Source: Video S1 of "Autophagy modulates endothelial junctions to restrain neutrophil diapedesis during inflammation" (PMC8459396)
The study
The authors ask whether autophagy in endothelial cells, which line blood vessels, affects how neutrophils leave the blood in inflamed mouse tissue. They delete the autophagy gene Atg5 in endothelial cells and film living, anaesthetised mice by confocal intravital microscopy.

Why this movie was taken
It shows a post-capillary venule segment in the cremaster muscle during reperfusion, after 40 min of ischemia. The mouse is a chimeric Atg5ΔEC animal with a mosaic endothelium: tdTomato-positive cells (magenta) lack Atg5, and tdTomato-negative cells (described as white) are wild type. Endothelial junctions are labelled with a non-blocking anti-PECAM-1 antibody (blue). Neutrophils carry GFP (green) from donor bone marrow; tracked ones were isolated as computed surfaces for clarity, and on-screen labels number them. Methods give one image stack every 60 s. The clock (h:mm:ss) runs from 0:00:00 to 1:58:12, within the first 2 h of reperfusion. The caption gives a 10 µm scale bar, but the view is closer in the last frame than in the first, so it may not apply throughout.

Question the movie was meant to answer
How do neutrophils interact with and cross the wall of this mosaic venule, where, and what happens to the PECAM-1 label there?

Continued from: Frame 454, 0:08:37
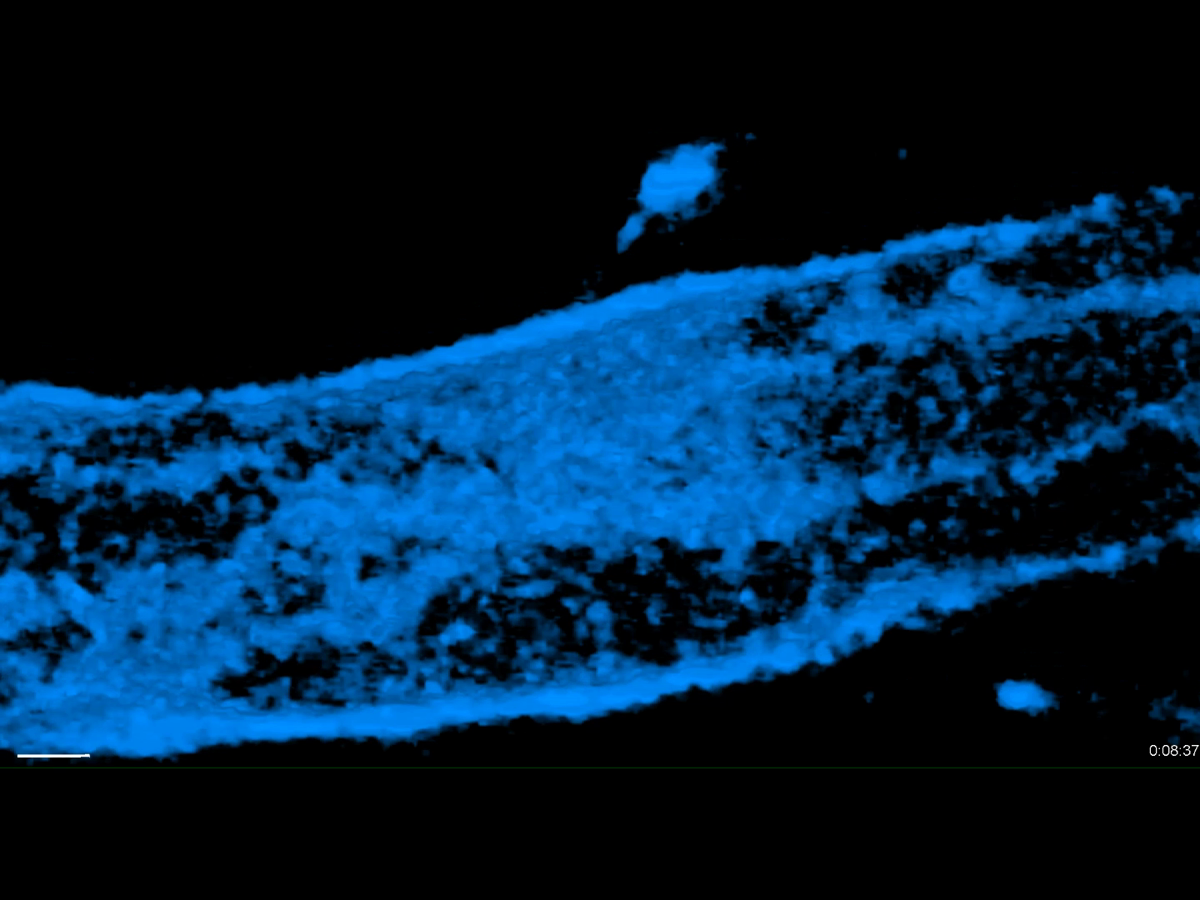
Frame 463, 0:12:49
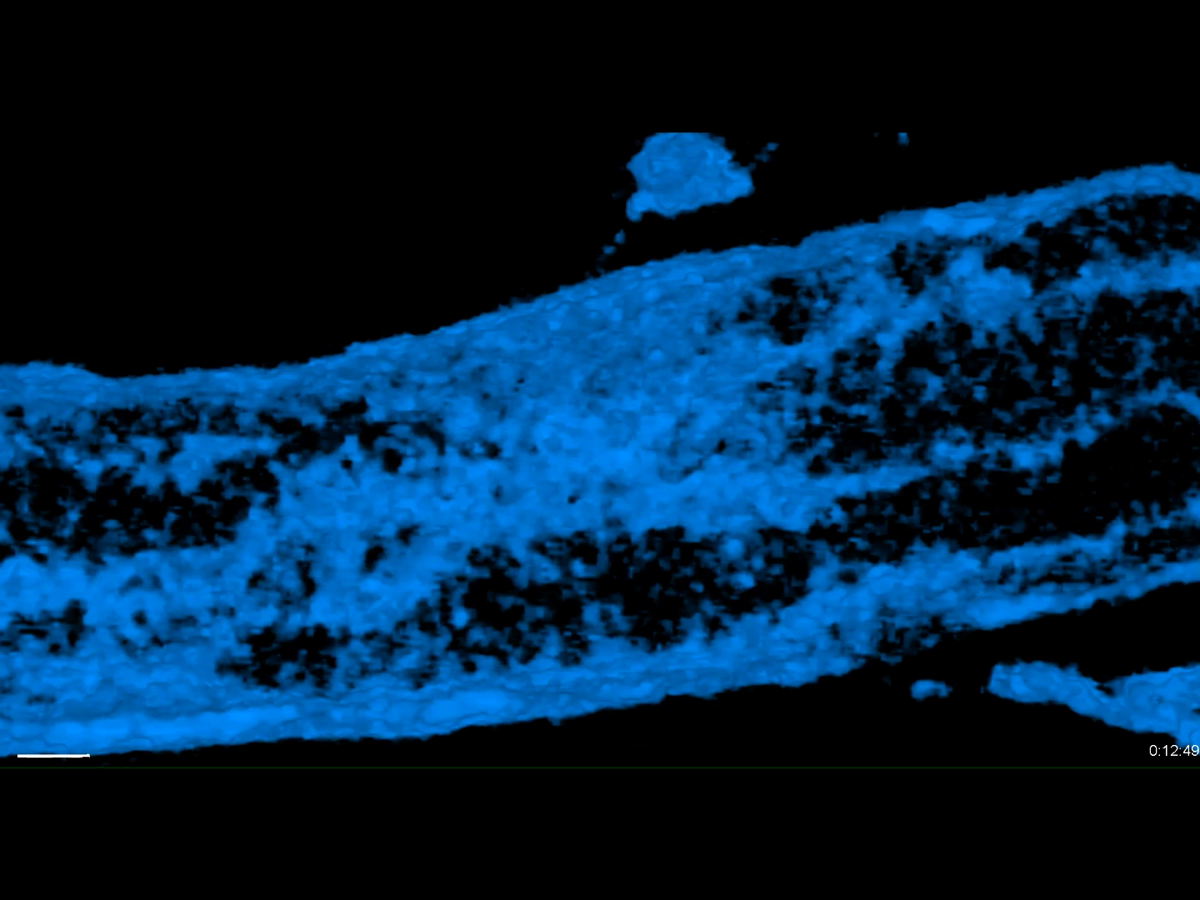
The endothelium shows little real change; the venule's side walls slip out of the imaged depth and then return. At 9:27 the flanks thin toward one end, the perivascular patch fades to a remnant and the capillary-like fragment outside the wall shrinks further. By 12.8 min all three come back together in a single step, and the visible wall is about a sixth wider toward that end. PECAM-1-poor cell bodies inside the vessel keep nearly the same places throughout, which argues against narrowing, dilation or a burst of PECAM-1 delivery to junctions. Because separate structures fade and return together, a tissue shift in depth is the likelier cause.

The restored flank carries a second PECAM-1 strand outside the main edge, with a narrow PECAM-1-poor strip between them, probably the margins of another endothelial cell curving around the vessel. Two strands were also visible at the start of the recording, so their apparent merging at 3:34 was probably not junction remodelling.

No neutrophil is displayed. The stillness from 10:18 to 11:59 is not evidence of junction stability, because the same image seems to be repeated.

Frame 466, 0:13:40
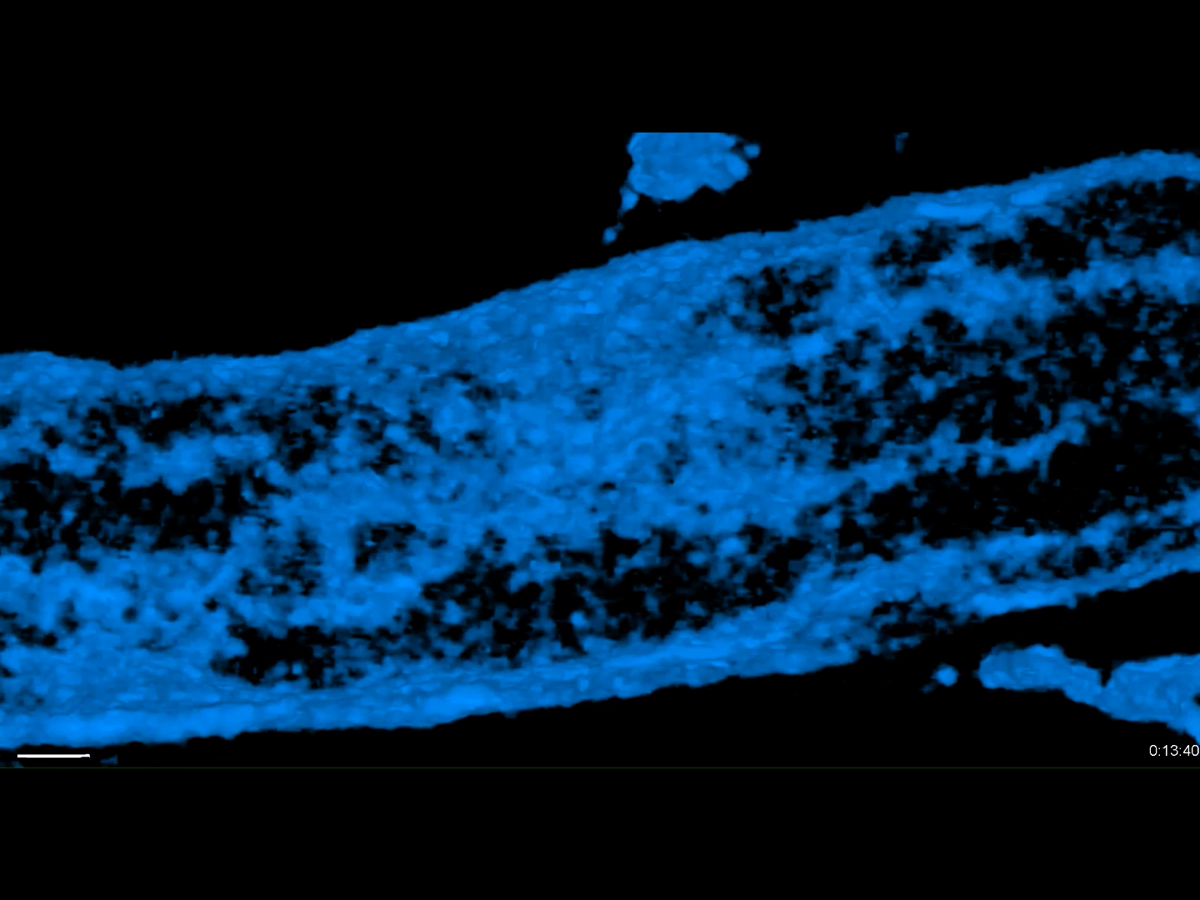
The endothelium stays essentially unchanged over this minute. Both walls, the perivascular patch and the probable capillary segment shift together by a small, similar amount, as expected if the muscle moves, while the venule keeps its calibre. The flank that came into view at 12:49 is still there, including its second PECAM-1 strand. This fits a lasting change in tissue depth, although it does not exclude a slower change in the label itself.

Within the wall, the broad PECAM-1-rich bands still enclose the same PECAM-1-poor cell bodies. A tiny slit in the central band at 12:49 is no longer distinct, and other pinholes have come and gone around it. None has grown into a lasting opening, so they are probably label mottling rather than junctions parting. No neutrophil is displayed, so by 13.7 min the movie still shows a wall without tracked transmigration.

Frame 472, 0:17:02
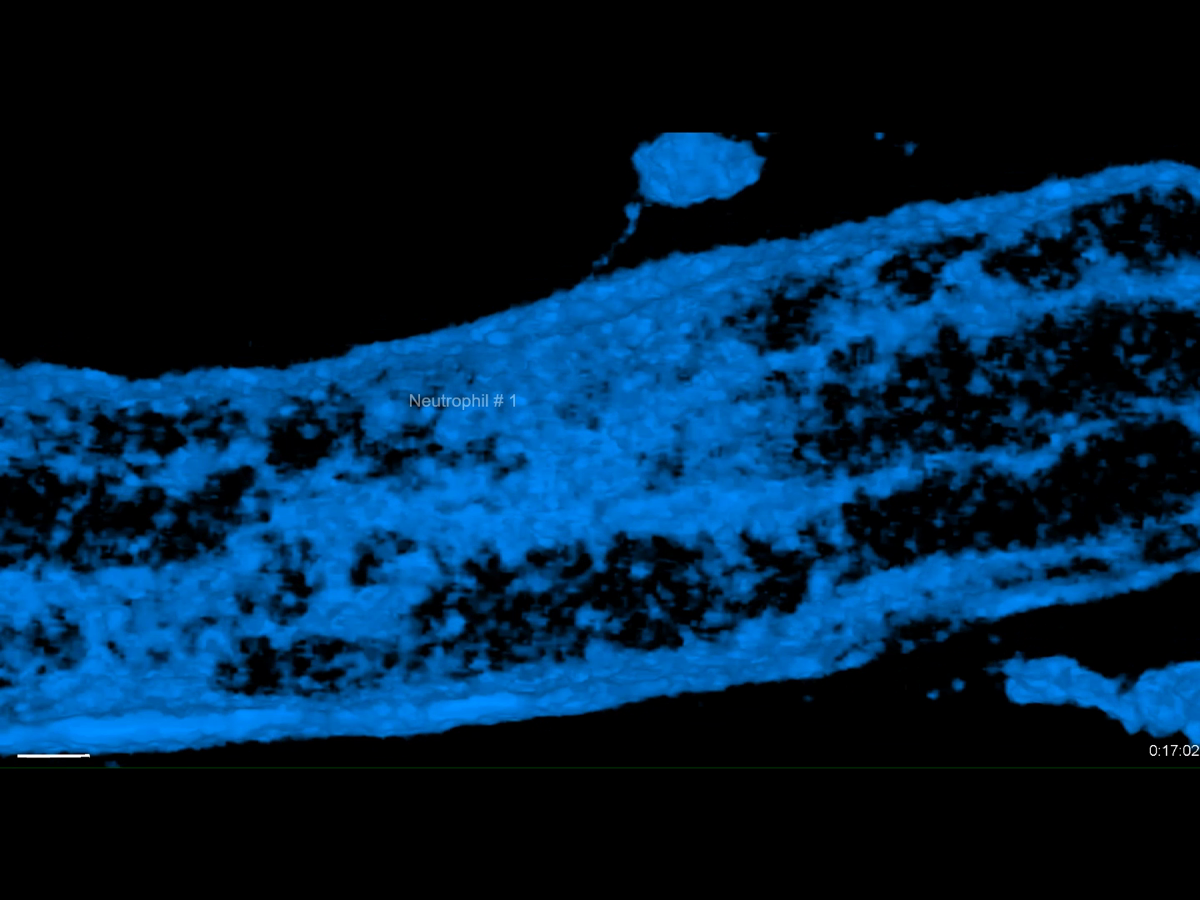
The first tracked neutrophil is announced but cannot yet be seen. "Neutrophil # 1" appears by 15:21 over the broad PECAM-1-rich area in the middle of the segment and stays there to 17:02, with no GFP surface beside it. The label therefore probably marks where to watch, and it is not evidence that the cell has adhered or begun to cross.

The endothelium there shows no distinct ring or lasting opening. Dark spots around the label change from one time point to the next, like the mottling elsewhere, so no site of junction loosening can be picked out before the neutrophil arrives. The image seems to be repeated between 15:21 and 16:11, so that stillness says nothing about junction stability.

The wall and the perivascular patch shift together again by 17:02, consistent with tissue movement. A beaded PECAM-1-positive thread runs from that patch to the wall, possibly a thin capillary link, though a collapsed vessel remnant or thresholded background could look similar.

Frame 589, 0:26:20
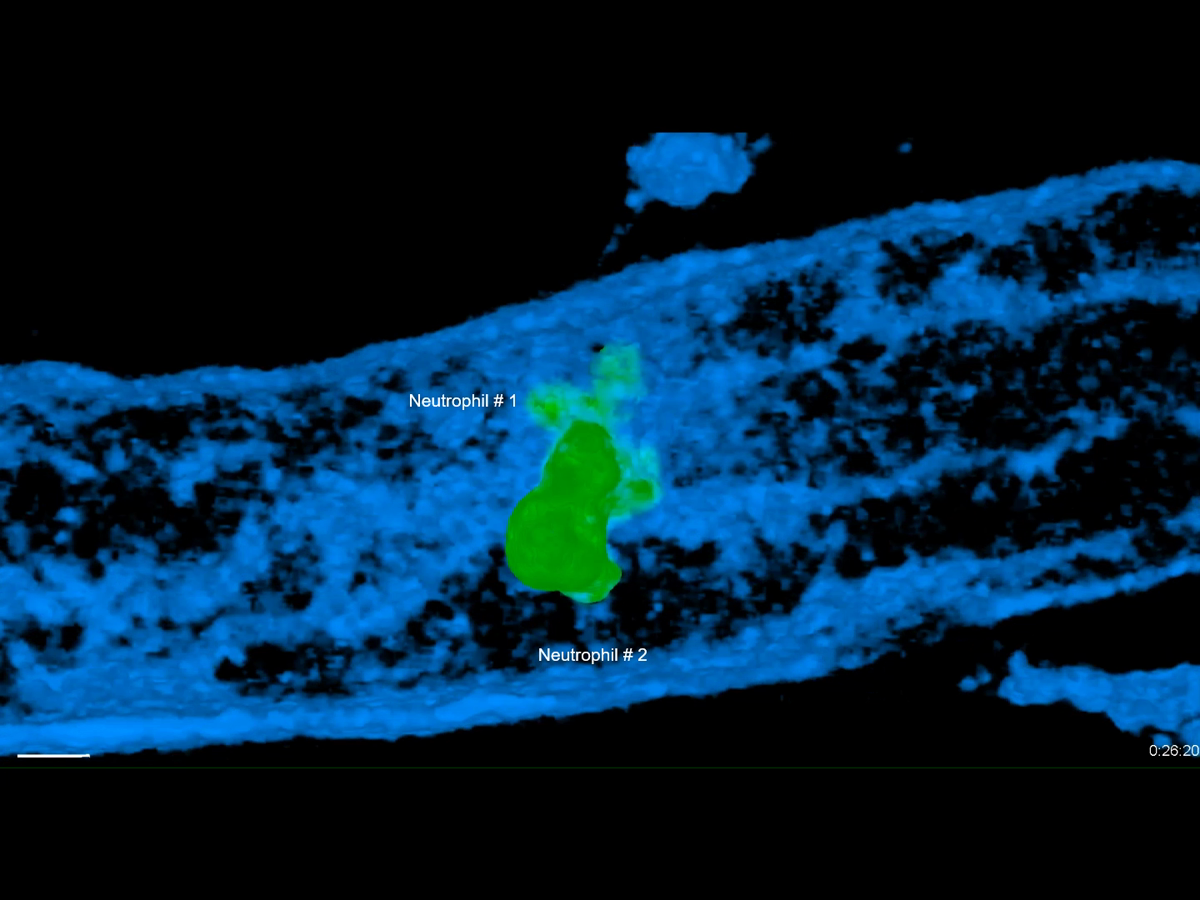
The endothelium has opened its first clear pore, and neutrophil 1 is passing through it. The neutrophil first appears at 19:33, already rounded over the site, and by 20:24 a small process shows through the PECAM-1 label. With the cell hidden at 22:12, a distinct PECAM-1-free hole is visible, absent at 18:43 and a little under half the neutrophil's width, so the cell must squeeze through. Matched to the starting tdTomato map, the hole lies in Atg5-deficient territory, close to where the contact between two mutant cells reaches the wild-type cell's border. PECAM-1 was probably pushed aside as the junction parted, but local loss would look similar.

The neutrophil's bulk first lies on the near side of the wall; by 24:19 branches of GFP lie beyond it, which suggests passage away from us, probably out of the lumen. An extra near-side lobe at 23:14, gone by 24:19, may be a touching cell or a surface-rendering error.

Neutrophil 2 appears at 23:14 over the neighbouring wild-type cell and moves up to touch neutrophil 1 by 24:19. A loosened junction could attract followers, as at "hotspots" in other venules, but the touching cells cannot be cleanly separated, and neutrophil 2 has not clearly crossed.

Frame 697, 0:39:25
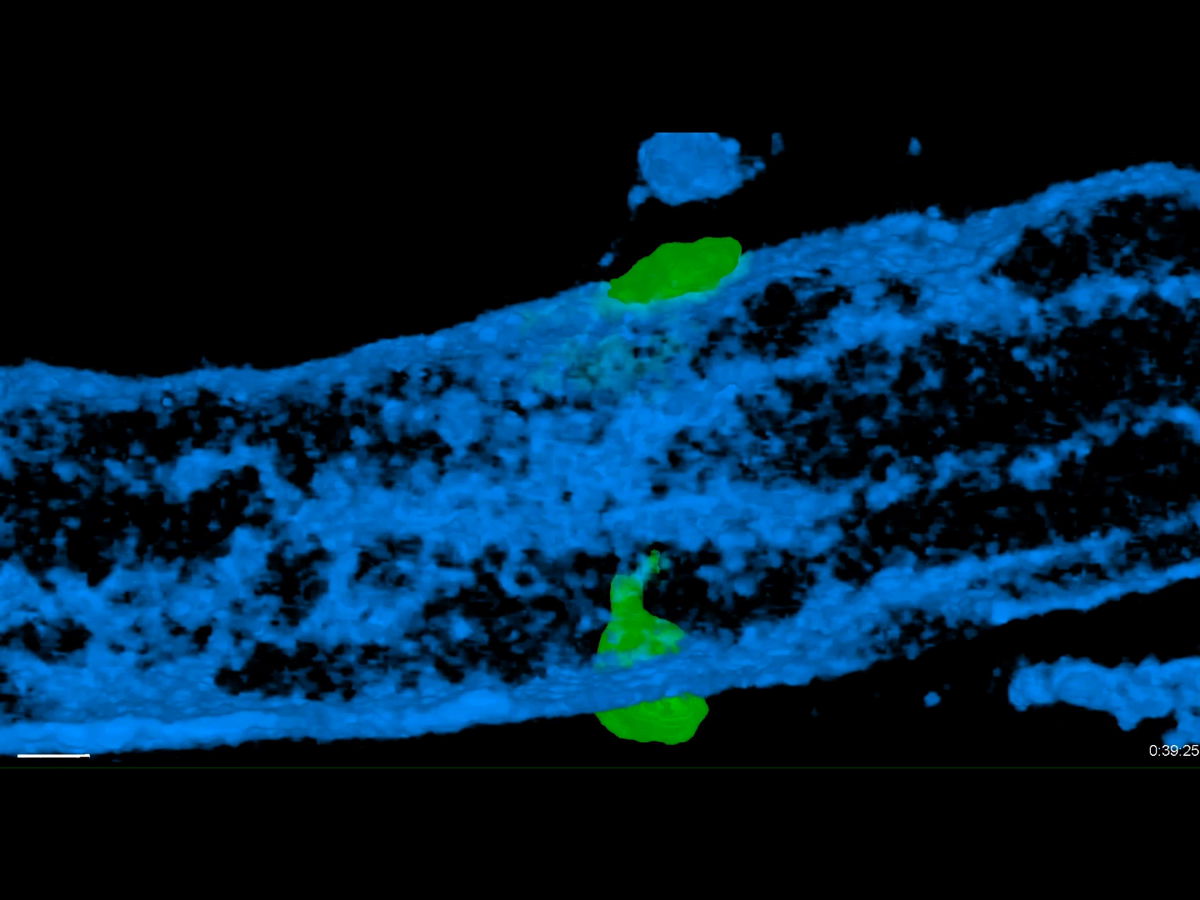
Both neutrophils complete their crossing, and the endothelium then closes behind them. With the cells hidden at 28:12, two labelled pores are separated by a narrow PECAM-1-positive bridge, so neutrophil 2 seems to use its own opening beside neutrophil 1's. Pore 1 stays in Atg5-deficient territory. Pore 2, about two-thirds as wide, falls in the PECAM-1 outline of the wild-type cell where it faces mutant cells, probably a mixed border. The spot is therefore a local hotspot close to where mutant and wild-type cells meet. A third, unlabelled gap overlies GFP already beyond the wall, so a gap need not mark a crossing.

By 31:46 only two small rounded rear ends remain on the near side, at the pores, and by 32:37 none does. From first appearance, neutrophil 1 therefore took about 13 min to cross and neutrophil 2 about 9.

By 39:25 two neutrophils have left the site in opposite directions, both extending past the vessel's outline, which supports exit from the lumen, though which is which is uncertain. They hug the wall, perhaps crawling between endothelium and pericytes as in other venules (PMC6303217).

PECAM-1 covers both pore sites again by 36:52, within about five minutes of the last rear ends. In cultured endothelium, pores close directly behind the cell by local actomyosin contraction (PMC4737874).

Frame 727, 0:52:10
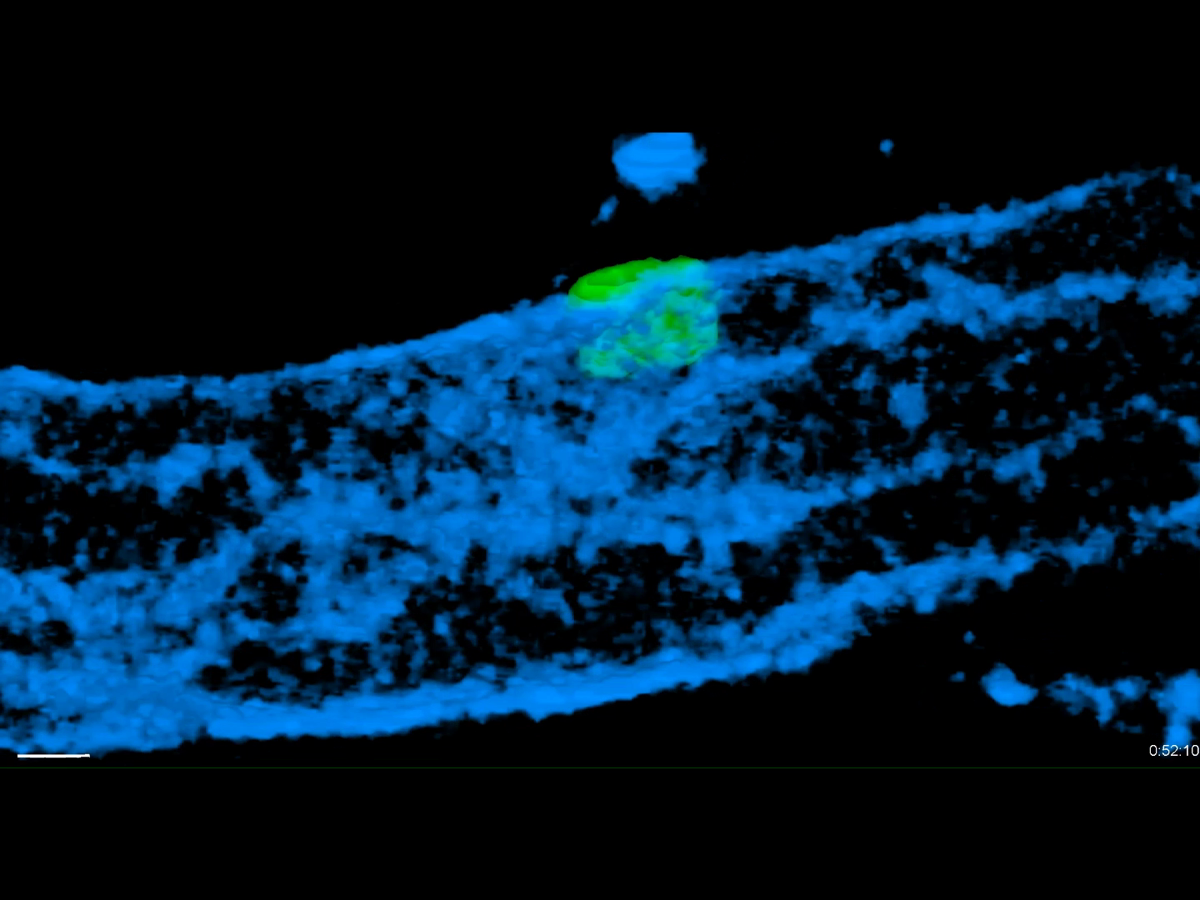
The two neutrophils now behave differently once outside the endothelium: one leaves the venule while the other stays on its wall. The leaving cell pushes its front farther from the vessel by 41:07 and by 43:40 trails only a small piece visible through the wall, probably its rear. It is absent by 46:13, having probably crawled beyond the imaged region into the muscle.

The other extends a rounded lobe outward, shifts most of its bulk into it by 43:40, then lies flat along the wall again at 46:13. This looks like a failed attempt to leave, although an unresolved second cell could have contributed. By 52:10 it has spread back around the vessel, behind the PECAM-1 label, probably crawling beneath the endothelium. Re-entry into the lumen is not shown.

The endothelium forms no new distinct pore, so the junction stays resealed. Its outer PECAM-1 strand fades together with the neighbouring capillary segment, suggesting a tissue depth shift, not junction loss.

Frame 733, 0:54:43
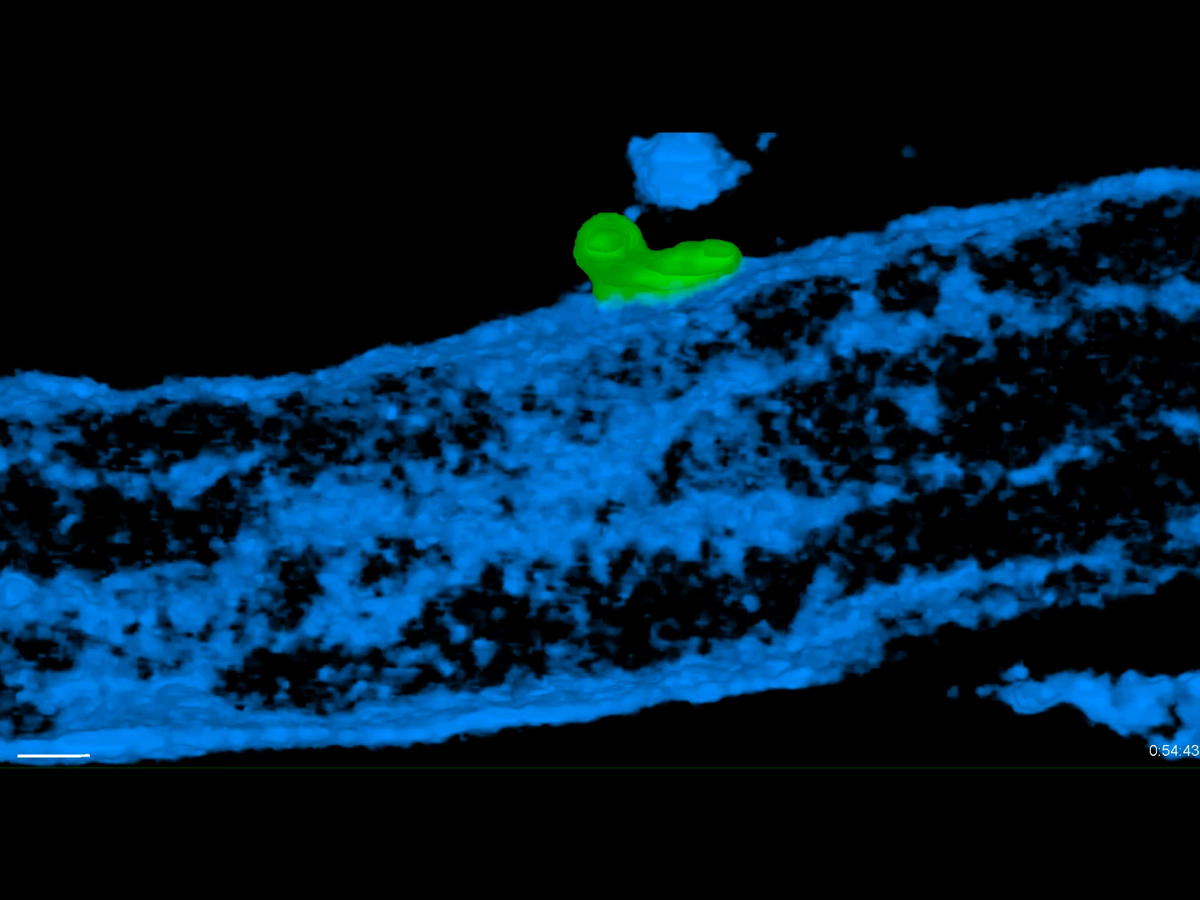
The neutrophil left on the venule turns outward again and begins what looks like a second attempt to leave. At 52:10 much of it lay behind the PECAM-1 label. By 53:52 nearly all the visible cell is gathered along the outer edge of the wall, and by 54:43 one end has pushed a rounded lobe into the tissue while the rest still lies along the vessel. The lobe forms within about a minute, a speed that fits actin-driven protrusion. The cell is probably searching for a way through the pericyte layer and basement membrane, a barrier beyond the endothelium that these labels do not show. A second, unresolved neutrophil could still account for the lobe.

The endothelium shows no new lasting pore, so this step does not appear to need another junction opening. Its faded outer PECAM-1 strand returns together with the neighbouring capillary segment, strengthening the view that tissue depth had shifted. That shift may also exaggerate the neutrophil's move outward. The unchanged view from 52:10 to 53:01 appears to be a repeated image, not a pause by the cell.

